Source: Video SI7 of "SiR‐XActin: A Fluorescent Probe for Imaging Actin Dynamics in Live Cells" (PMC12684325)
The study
The authors make a far-red fluorescent probe for actin filaments (F-actin), SiR-XActin, from a simplified relative of the natural product jasplakinolide joined to the dye Si-rhodamine. They test how it labels live cells and whether it disturbs them, compared with existing actin labels.

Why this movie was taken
It belongs to the tests on fast actin dynamics at the leading edge of Cath.a-differentiated (CAD) cells, where filament assembly and retrograde flow are well documented. Two panels show different live cells: left, SiR-XActin; right, SPY650-FastAct, another synthetic probe sold for dynamic actin, whose structure is undisclosed. Each panel is a single channel in what appears to be inverted grey, so darker means more probe signal. The printed clock runs from 00:00 to 02:59 over 180 frames, read here as minutes:seconds, about 1 s per frame. Probe concentrations and a scale bar are not given for the movie.

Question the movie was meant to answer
Which actin structures does each probe label in live CAD cells, particularly at the leading edge, and how do they move over time?

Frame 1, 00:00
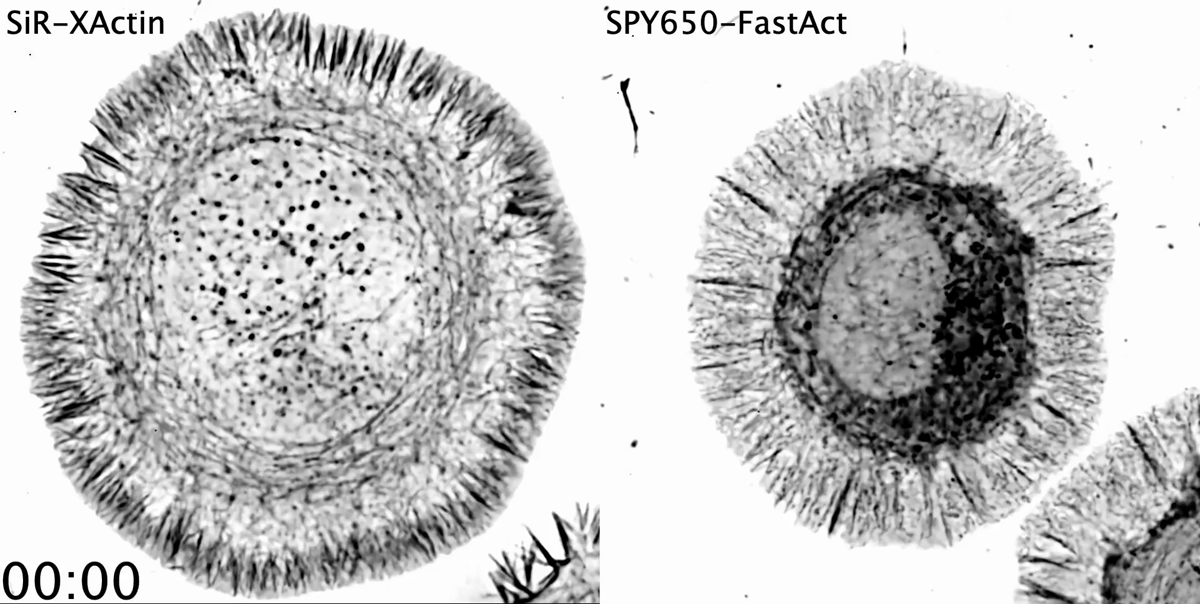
Each CAD cell, a neuron-like line, has spread into a disc ringed by lamellipodium. In such cells, actin monomers are known to add to filament barbed ends against the edge membrane, while membrane resistance and myosin II contraction drive the network inward. Disassembly farther back returns monomers to the front, so a still outline can hide rapid turnover. The experiment asks which of these structures each probe marks and whether their flow can be followed; jasplakinolide relatives can stabilise filaments, so labelling might slow what it reports.

At the start both cells are fully spread and unpolarised. SiR-XActin marks a dense fringe of short radial bundles, probably microspikes embedded in the lamellipodial meshwork, then a looser net and circumferential fibres resembling the contractile arcs of the lamella. Round puncta beneath the cell centre could be actin foci or probe in vesicles. SPY650-FastAct marks finer radial ribs across a broad lamellipodium, but its strongest signal is granular and surrounds a paler oval, probably the nucleus. That granularity suggests probe held in endomembranes, although cortical actin may contribute. These are different cells, with concentrations not given and possibly different focal planes, so contrast alone cannot rank the probes. One frame cannot show flow.

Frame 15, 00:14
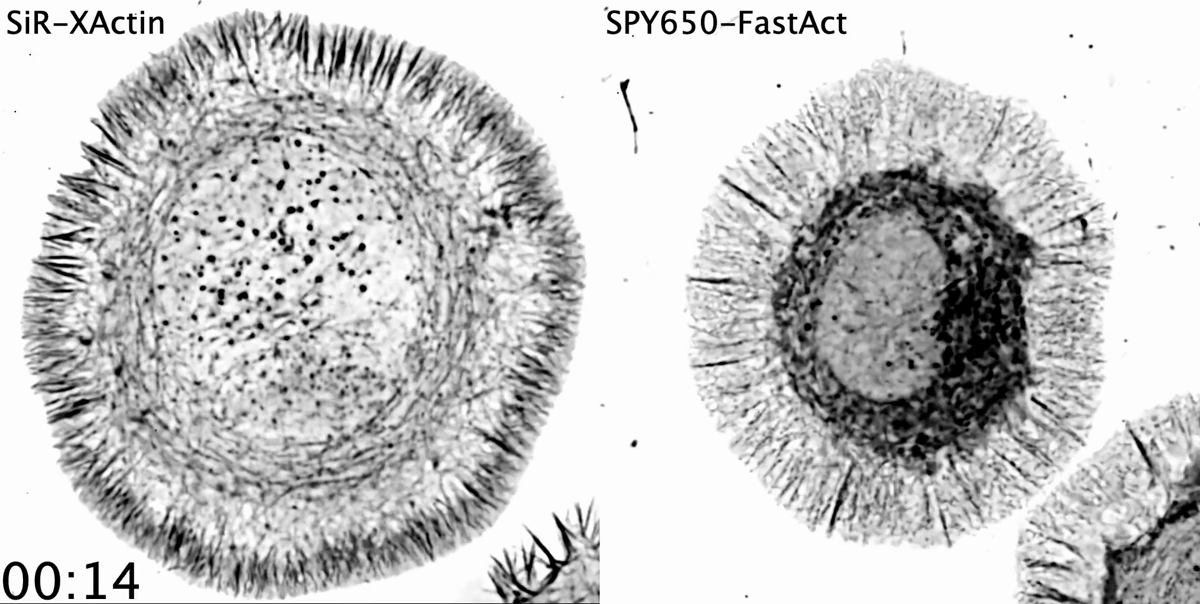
Both cells hold their spread shape while the actin inside them streams inward. Fine texture and features along the radial bundles move from the rim toward the centre all round both cells, by about 13% of the cell radius per minute in the SiR-XActin cell and 24% in the SPY650-FastAct cell. Because the rim stays put, new filament must be added at the edge about as fast as it is carried away. Most bundles keep their places around the rim, so they probably persist as tracks, growing at the tip while their filaments slide inward. The inward motion slows toward the cell body, the fast lamellipodium and slow lamella described in other spreading cells (PMC2535565). A dense knot at the base of the SiR-XActin lamellipodium splits into smaller pieces as it is carried in, and individual ribs in the other cell fade or lengthen.

The central SiR-XActin puncta do not join this flow. Typical ones shift by only a small fraction of their width within ten seconds, which favours anchored ventral actin foci or tethered vesicles over freely moving ones. The SPY650-FastAct granules rearrange around the stable pale oval, as endomembranes would. Neither probe has frozen its cell.

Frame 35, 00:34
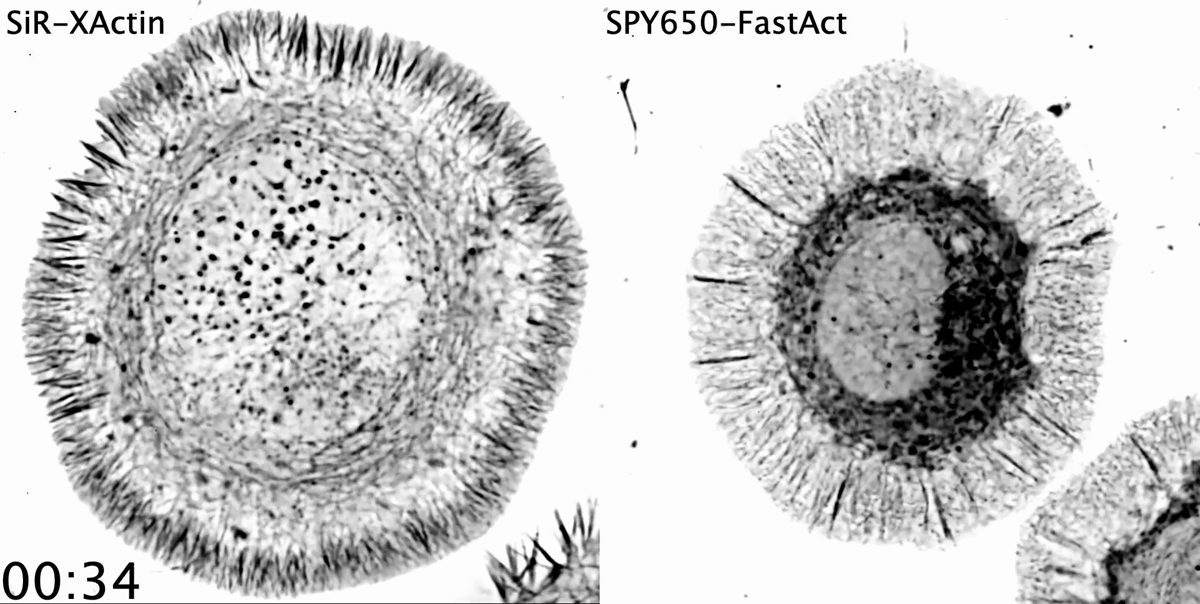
Both cells keep drawing their actin network inward within a nearly constant outline, at about 12% of the cell radius per minute under SiR-XActin and 23% under SPY650-FastAct. In the SiR-XActin cell, the knot at the lamellipodium base breaks up further, while compact foci become prominent at two other places along the inner fringe. These foci are carried toward the centre with the network, one at close to the speed of the fringe and one more slowly. Filaments probably gather there as inward-moving bundles are compressed against the slower lamellar network and later disperse by severing or depolymerisation; local new assembly could look the same.

In the SPY650-FastAct cell, a short thick bundle beside the cell body fades within about eight seconds as it reaches the end of its inward path, whereas several long ribs keep their places while features along them travel in. Bundle lifetimes therefore differ widely. A strongly labelled element near one edge comes, goes and changes angle; it is probably loose material or a waving surface protrusion, and its motion is not the network's flow.

The central SiR-XActin puncta mostly hold position while some new ones appear, and the SPY650-FastAct granular mass holds its overall place.

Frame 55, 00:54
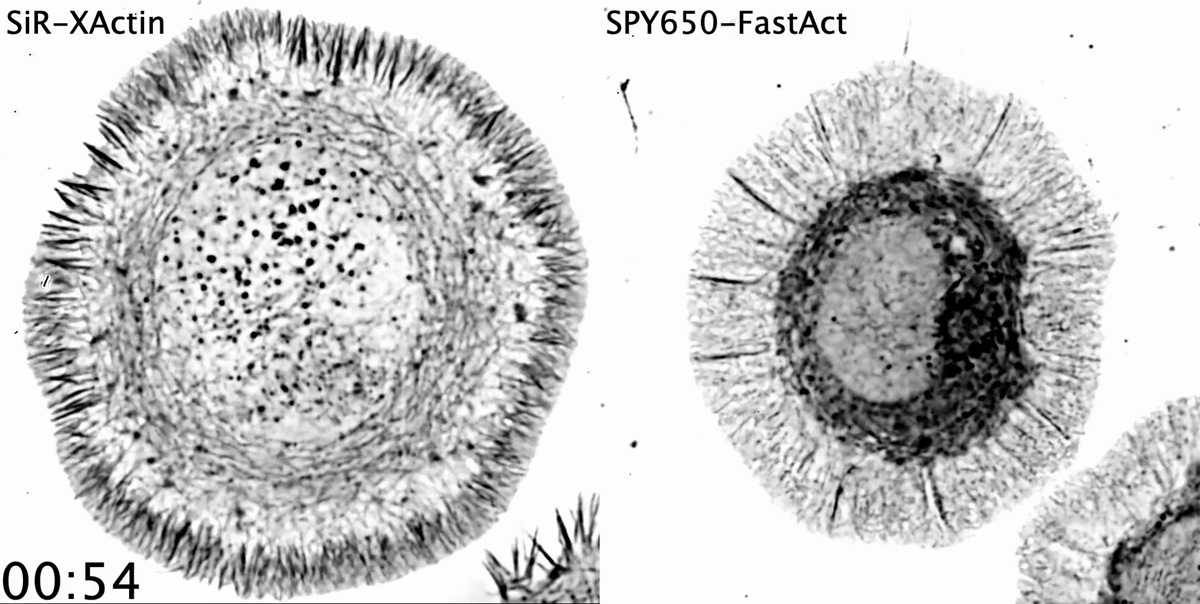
Both cells keep a steady rim while the actin behind it flows inward, still at about 12% of the cell radius per minute in the SiR-XActin cell and 23% in the SPY650-FastAct cell. In the SiR-XActin cell, one of the two foci at the inner edge of the fringe is gone within about 15 s and the other fades more gradually as both travel in. Meanwhile a new compact focus, on the flank opposite one of them, stands out by about 00:41. It is carried toward the centre by more than its own width during the interval, at about the speed of the fringe, so it marks the moving network and not a fixed adhesion. Gathering of bundles followed by disassembly fits these foci, perhaps helped by myosin, which is not labelled.

The larger central puncta keep a recognisable arrangement for 20 s while the network around them moves. That sets them apart from the flowing actin: anchored ventral foci, perhaps podosome-like, are plausible, as are tethered vesicles.

In the SPY650-FastAct cell, several ribs persist while others strengthen in the lamellipodium, again showing unequal bundle lifetimes. The dark element outside its edge disappears early, favouring loose material.

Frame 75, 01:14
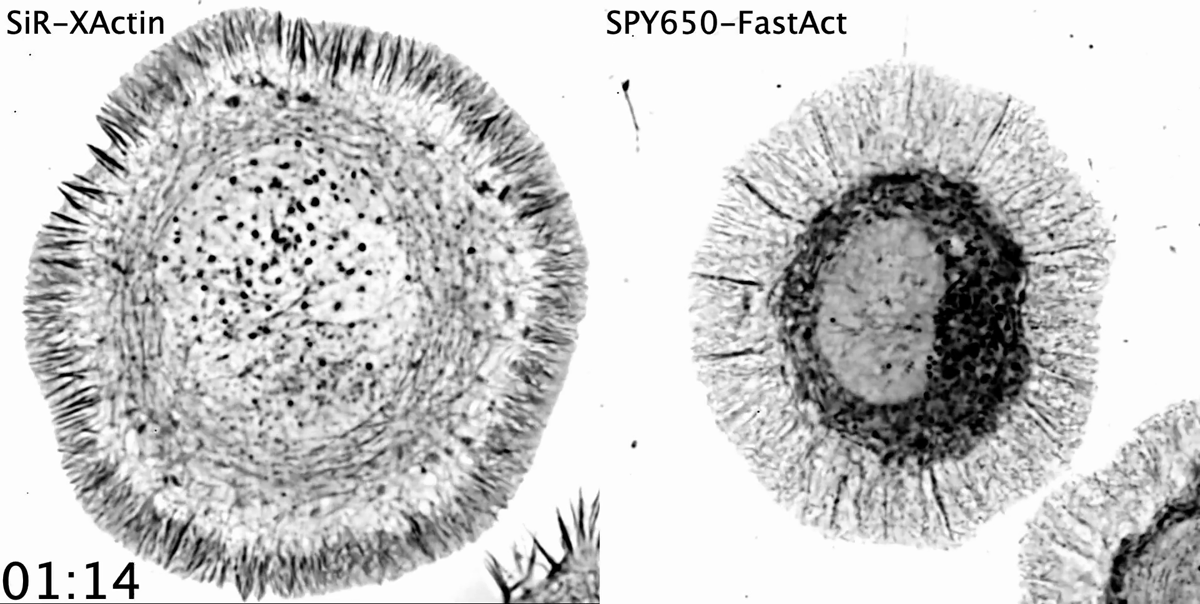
Both cells go on treadmilling actin within a steady outline, but the inward flow in the SiR-XActin cell is now slower, about 10% of the cell radius per minute, while the SPY650-FastAct cell runs at about 21%. With the rim still nearly stationary, slower flow implies slower net assembly at the edge. The base of the SiR-XActin lamellipodium remains busy: the compact focus carried over from the last interval keeps moving in as it shrinks but survives. A second cluster farther round the fringe condenses until about 01:07, then loosens, while another group gathers from about 01:04 and is still there at the end. Repeated gathering and dispersal fits compression of the inward-moving network where it meets the slower lamella, followed by disassembly.

Beneath the centre, SiR-XActin puncta keep their general arrangement and the area they cover increases slightly, while fine fibres run between them.

In the SPY650-FastAct cell, a strong rib fades while others persist. Granules shuffle within a fixed perinuclear mass, as crowded endomembranes might. Several specks over the pale oval stay put, and thin threads emerge there by 01:14; these are probably cortical actin above or below the nucleus, so this probe too may label fine central filaments.

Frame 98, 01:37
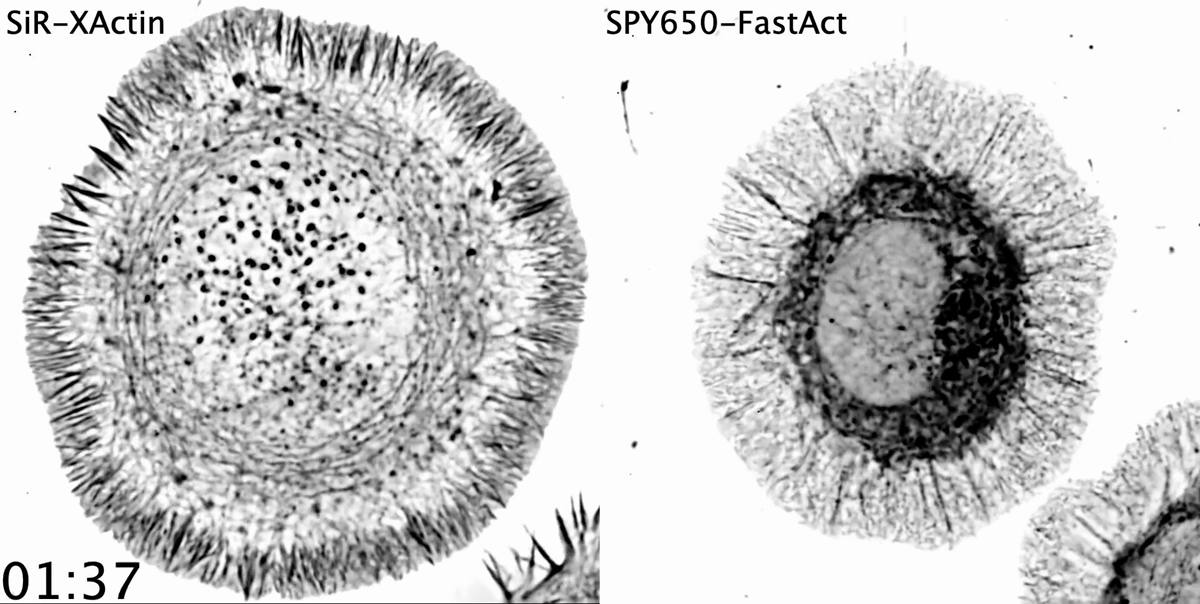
Actin bundles in both cells flow inward, gather and come apart while the lamellipodial rim stays in place. The SiR-XActin network has slowed again, to about 9% of the cell radius per minute; the SPY650-FastAct network moves at about 20%. In the SiR-XActin cell, loose spots at two sites along the inner fringe consolidate into compact foci by about 01:29 and persist to 01:37. This is the condensing half of the cycle seen earlier, probably bundles collapsing together, possibly helped by myosin.

Beneath the centre, the puncta hold their places and together cover more area than at 01:14, while the long fibres between them become less distinct; fibre turnover or a slight focus change could explain the fibres.

In the SPY650-FastAct cell, one thick rib reaches the perinuclear mass by about 01:22, its inner end curving sideways along the margin of that mass, as a bundle pushed in from the rim would bend against a slower network. It frays into finer strands after 01:29, as expected if crosslinked filaments separate or depolymerise. A neighbouring rib fades. Threads over the nucleus weaken while one speck stays fixed, consistent with cortical actin there.

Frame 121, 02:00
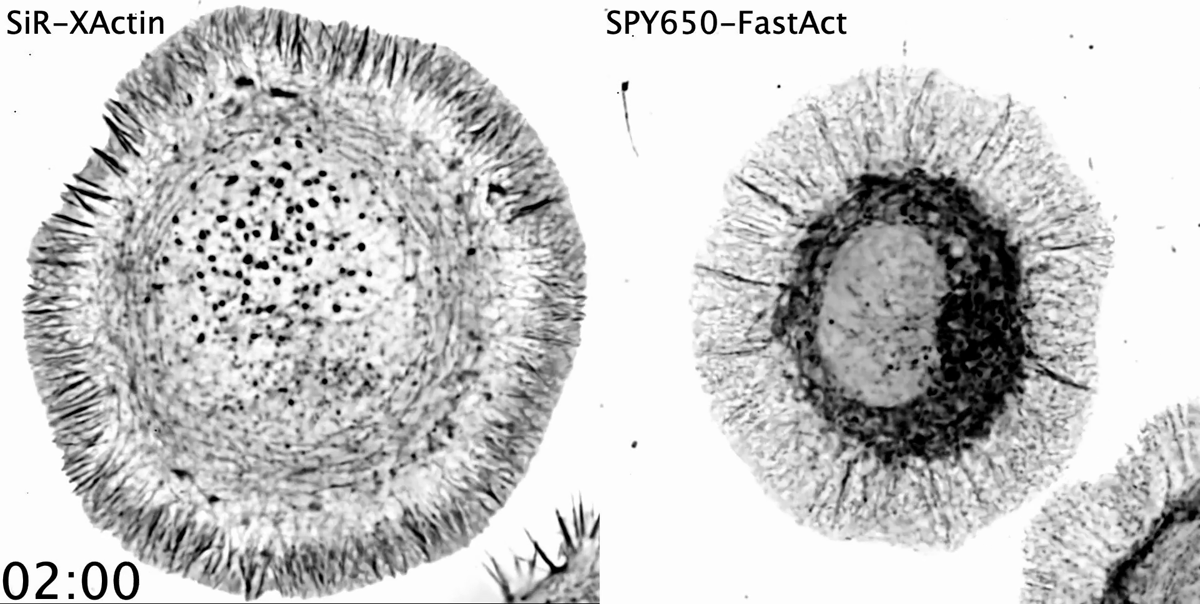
Behind a steady rim, the SiR-XActin cell reshapes the actin foci it had gathered at the base of the lamellipodium. On one side, a compact focus and its weaker neighbour become flattened bars lying along the rim by about 01:52, and the neighbour's bar is still distinct at 02:00. Both creep inward at roughly half the speed of the fringe outside them, so incoming bundles may be piling up and bending sideways against the slower lamella, a route into arcs described in other spreading cells; no bar visibly joins an arc. Elsewhere, one focus opens into an angular shape and then shrinks, while another breaks into small remnants, as disassembly would produce.

The whole fringe still moves inward, now at about 7% of the cell radius per minute, close to half its starting rate; the SPY650-FastAct network has slowed less, to about 19%. In that cell, two thin strands beside the perinuclear mass merge from about 01:45 into one of the strongest ribs by 02:00, as bundling would produce. The frayed rib opposite fades. Specks over the nucleus come and go around one fixed spot, and fine threads reappear, consistent with cortical actin turnover. Central SiR-XActin puncta largely hold position, favouring anchored foci.

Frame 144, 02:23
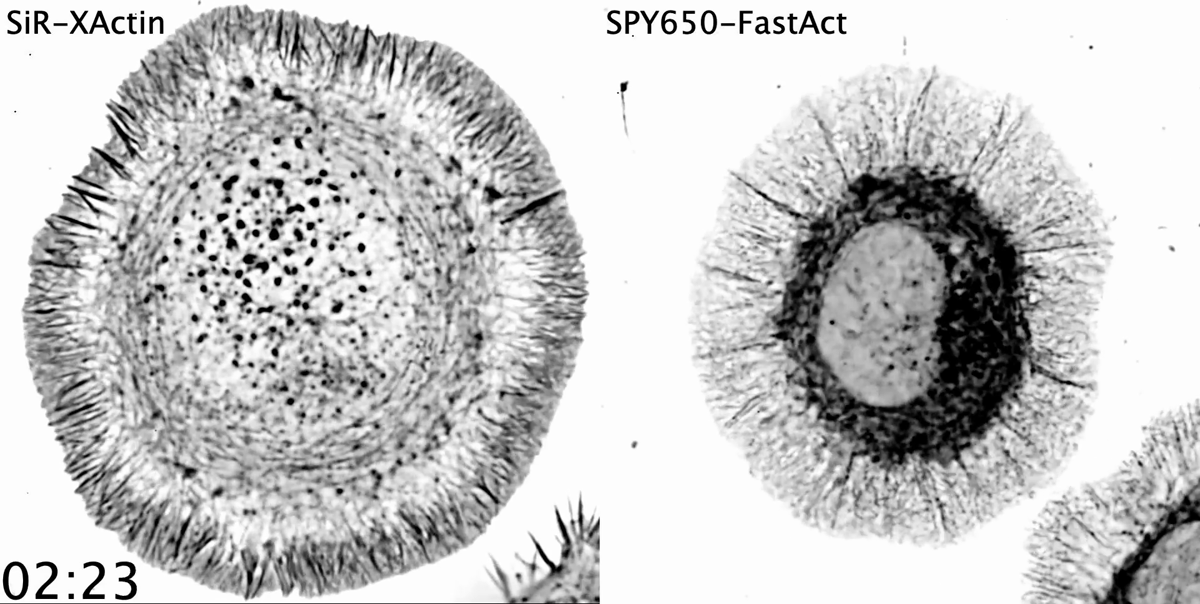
In the SiR-XActin cell, neighbouring bundles on one flank finish zipping into a single thick radial bundle. At 02:00 strands there lie side by side and are already partly merged; by about 02:15 one straight bundle spans most of the lamellipodium and nearly reaches the rim, where it stays to 02:23. Crosslinkers probably joined adjacent filaments, and tip elongation may have contributed. The compact focus just inside it persists.

The two bars at the lamellipodium base hardly advance and do not join the arcs: one rounds up into a compact focus and the other becomes irregular, which favours continued local condensation over conversion into arcs. A smaller focus elsewhere along the base condenses, then fades. The fringe flows inward at only about 6% of the cell radius per minute, under half its initial rate, so net assembly at the almost stationary rim has probably fallen too.

The SPY650-FastAct network still moves at about 17% of the radius per minute. Its strong rib beside the perinuclear mass thins after about 02:19, while ribs elsewhere persist, and the perinuclear signal grows stronger although the lamellipodium does not, as probe collecting in endomembranes would do; a focus change could contribute. The specks over the nucleus become sparser, except for the fixed one.

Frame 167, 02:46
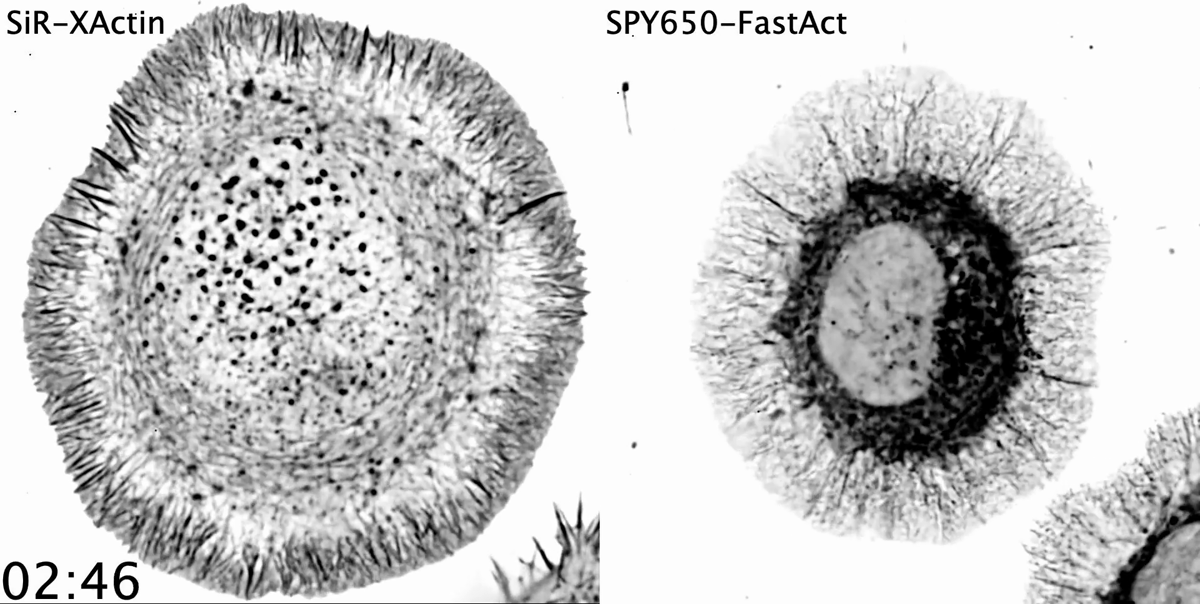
The SiR-XActin cell takes apart actin foci it had condensed at the lamellipodium base, the dispersal half of the cycle seen earlier. The focus just inside the thick radial bundle shrinks over about 20 s until only faint strands remain by 02:46. On the adjoining flank, one of the two foci derived from the bars stays compact while the other loosens and breaks up. Severing and depolymerisation, or crosslinker release, probably drive this. The thick bundle itself persists with its outer end at the rim, so it outlasts the focus at its base. Below it along the rim, several thinner bundles now push small points beyond the previously smooth edge, so tip growth there exceeds the weakened inward flow, which has dropped to about 5% of the cell radius per minute. Central puncta still largely hold their arrangement.

The SPY650-FastAct network flows at about 17% of the radius per minute. One long rib reaches the perinuclear mass at about 02:31–02:34, then its inner part weakens; several ribs become less continuous, while one on the opposite flank stays strong. Specks over the nucleus regroup around one fixed spot, consistent with cortical turnover. Apart from the new points, both outlines stay nearly constant.

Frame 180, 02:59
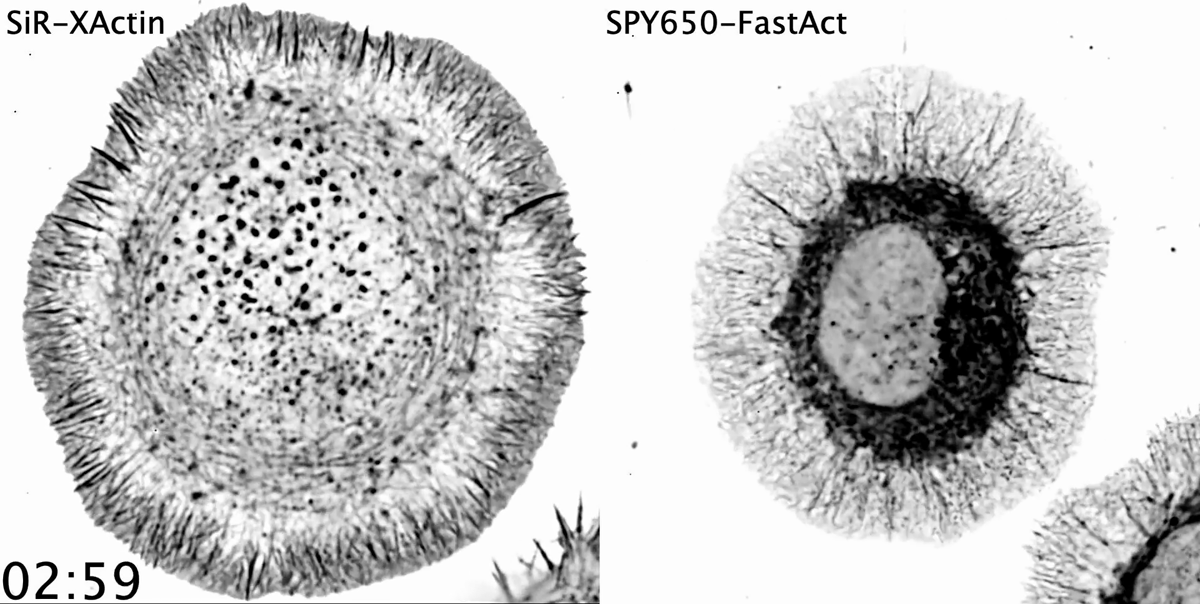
Both cells end the movie still drawing actin inward, but more slowly than they began: about 5% of the cell radius per minute in the SiR-XActin cell, against about 13% at the start, and 16% against 24% in the SPY650-FastAct cell. The two cells slow by different amounts, so a timing error common to both panels cannot explain it. Probe-induced filament stabilisation, light damage or natural variation could.

In the SPY650-FastAct cell, one long rib slides a short way toward the cell body with the network, where the rim has also withdrawn slightly. The strong rib on the opposite flank still reaches almost to the rim, and beside it a thin radial bundle becomes clear by about 02:50 and persists, probably by bundling or elongation. The specks over the nucleus keep their one fixed member while the finer threads fade.

In the SiR-XActin cell, the thick radial bundle persists, still without its inner focus, so crosslinking is probably what keeps it. Bundle tips on the neighbouring rim stand out as small spikes. Most central puncta hold position, again favouring anchored foci.

Neither probe halts remodelling over three minutes, but the falling flow means that stabilisation cannot be excluded without an unlabelled control.

